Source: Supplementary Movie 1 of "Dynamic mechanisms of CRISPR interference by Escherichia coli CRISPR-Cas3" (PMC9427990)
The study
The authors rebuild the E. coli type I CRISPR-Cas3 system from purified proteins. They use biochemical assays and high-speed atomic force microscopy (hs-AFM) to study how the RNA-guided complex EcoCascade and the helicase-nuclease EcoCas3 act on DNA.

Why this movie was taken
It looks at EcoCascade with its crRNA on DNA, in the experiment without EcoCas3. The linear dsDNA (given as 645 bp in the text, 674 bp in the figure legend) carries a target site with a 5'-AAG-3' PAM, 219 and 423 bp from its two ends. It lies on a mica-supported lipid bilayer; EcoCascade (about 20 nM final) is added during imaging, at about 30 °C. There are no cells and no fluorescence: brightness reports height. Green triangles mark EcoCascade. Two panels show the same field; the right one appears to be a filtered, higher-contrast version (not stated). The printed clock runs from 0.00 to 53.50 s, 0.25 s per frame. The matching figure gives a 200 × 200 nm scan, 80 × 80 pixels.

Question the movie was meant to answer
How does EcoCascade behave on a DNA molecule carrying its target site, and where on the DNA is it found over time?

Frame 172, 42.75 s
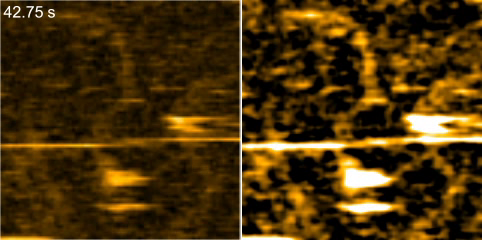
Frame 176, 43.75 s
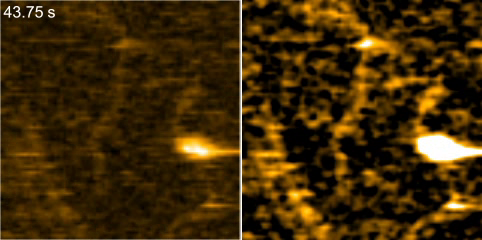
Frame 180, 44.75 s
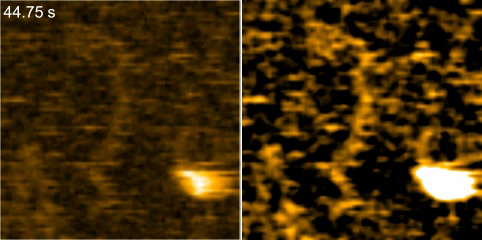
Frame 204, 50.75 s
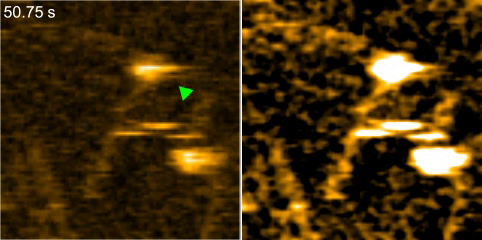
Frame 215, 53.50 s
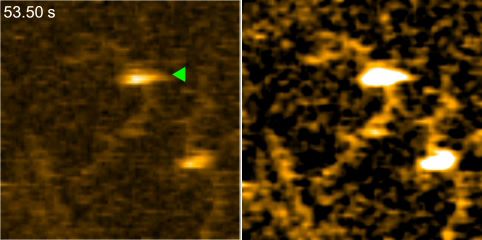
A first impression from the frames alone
EcoCascade probably crosses from one DNA to the neighbouring one and lands in the probable target region. Seen: at 47.50 s the right-hand mass is about 2.4 times its usual signal and the central DNA carries no retained complex. At 47.75 s the mass breaks up, a thin tall trail crosses the roughly 50 nm gap, and streaks continue up the central duplex. By 48.00 s the right-hand signal is single-sized and a compact particle sits at the central DNA's upper bend. One loss matched by one gain within 0.25 s suggests direct or very short-range transfer, then sliding or hopping to a holding site. If real, this is a search route besides landing from solution and 1D movement. Inference: the bilayer may favour it by confining protein and DNA in two dimensions. It is one event, so coincident release and landing remains possible.

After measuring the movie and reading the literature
CRISPR complex possibly crosses between neighbouring DNA molecules
Once in this movie, an oversized mass of CRISPR search complexes on one DNA shrinks to normal size, a bright trail spans the roughly 50 nanometre gap, and within half a second a complex sits on the next DNA near its expected target; this may be a short-range crossing, but most other arrivals on that DNA had no such donor and the order of events within the frame could not be timed.

Cascade must find a short target in a great deal of DNA. It lands from solution and scans short stretches of one duplex; jumps between segments were left out of the closest Cascade study I read.

Two tests the claim needs failed or could not be run. The order of departure and arrival inside the frame depends on the slow-scan direction, which I could not recover. And matched loss and gain is not above chance over the movie: apart from the reported event, 1 of 7 arrivals on the central DNA goes with a right-hand loss, against a base rate of 10% (p=0.52); jumps are not significantly paired (p=0.08).

The observation itself holds, for one event. From about 44.5 to 47.75 s the right-hand mass is 2.4 times its usual size and the central DNA has no retained complex. At 47.75 s the mass is still double, a slanted band four scan lines thick joins it to the central DNA, and nine lines on the central duplex carry streaks, against 0-2 in each of the 62 preceding frames. At 48.00 s the right mass is single and a complex sits at the central DNA's upper bend, where it stays to the end. Its position, 0.62-0.70 of the length by tracing, fits the 67±3% of target binding, though the DNA ends are uncertain.

Two details weaken or refine the reading. The gain is only 56-70% of the loss. The gap is 54-59 nm at the trail but about 24 nm at the right DNA's free arm.

I put a short-range crossing in this event at about 50%, by release and quick recapture more likely than by holding both DNAs. Coincidence (about 30%), a push by the tip (12%) and a scan artefact (8%) remain. Same molecule, direction, mechanism and any role of the bilayer are untested, and nothing here shows a general search route. Movies 2 and 3 offer no clean case.

The source paper prints these frames in Fig. 4b and explains them as search along the central DNA; the text, review file and supplement passages read do not mention a crossing. Comparable jumps are known: SfiI by high-speed AFM within one DNA, p53 at crossed DNAs. What is left is one suggestive Cascade case of a known kind. Raw line timing and more fields with paired DNAs would decide it.

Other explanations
1. Coincidence, about 30%: one complex left to solution while another landed. For: about 20 nM free Cascade; 6 of 7 other arrivals had no right-hand loss, so landing without that donor is the usual route here; gain only 56-70% of loss; pairing over the movie not significant. Against: same-frame timing and the slanted joining trail.

2. Tip-driven transfer, about 12% as the main cause: the scanning tip knocked the loose complex off and dragged it. For: fast AFM can disturb weak binding (PMC7496922, abstract only), streaks are common. Against: the double mass lasted about 14 scans before this. It may also have triggered the main explanation.

3. Scan or imaging artefact, about 8%: the band is parachuting or a feedback glitch, or a free particle's streak crossing the gap by chance (gap-spanning streaks in 15 of 215 frames, mostly beside a central blob). Against: most tails run rightwards while this band shifts left over successive lines, and a complex then stays.

4. Sliding through a DNA-DNA contact: ridges stay 24 nm or more apart in averages and the trail lies about 24 px below the arm's tip. Weak; counted within 'short-range crossing'.

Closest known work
Nearest by system, PMC10281945 (opened): Aldag 2023, St-Cascade combines 3D with limited 1D diffusion. It says its stretched-DNA model does not take intersegmental jumps into account, and that such jumps are known on coiled DNA. Same: Cascade, facilitated diffusion. Differs: no crossing between duplexes.

Nearest by method, PMC8745619 (opened): high-speed AFM of SfiI shows sliding, jumping (including from one flank to the other end) and site-bound segment transfer. Differs: a two-site restriction enzyme, within one DNA molecule.

PMC7037437 (opened): review; p53 turns onto the other DNA at crossed strands, direct evidence of intersegmental transfer. Differs: fluorescence, touching DNAs.

PMC13307933 (opened): preprint, Cas13 search by intersegmental transfers on RNA. Differs: RNA target, kinetics and model.

PMC6050341 (abstract only): Cas12a 1D diffusion. Xue 2017 on E. coli Cascade search is cited in the source review file and in PMC10281945; not opened.

Left as new: one candidate Cascade crossing between two separate DNA molecules, seen by AFM.

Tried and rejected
Slow-scan direction: edge-noise adjacency, blob extent versus displacement, streak wrap-around and post-streak recovery, and extent versus displacement on Movie 3; none decided it, and none was validated where the direction is known. Matched jumps over the whole movie: rho -0.13, p=0.08. Arrival count: 1 of 7 other arrivals with a right-hand loss, p=0.52. Other candidates: 12.25 to 12.50 s (right 393 to 68, centre 0 to 187), but the right complex was moving fast and there is no trail; 42.50 to 42.75 s (left-edge signal 216 to 50 as a central complex appears), no traced path. Contact of the two DNAs at the upper bend: suggested in single frames, not in averaged ridges (24 nm or more apart). Movie 2 middle panel: duplexes touch, no readable transfer.

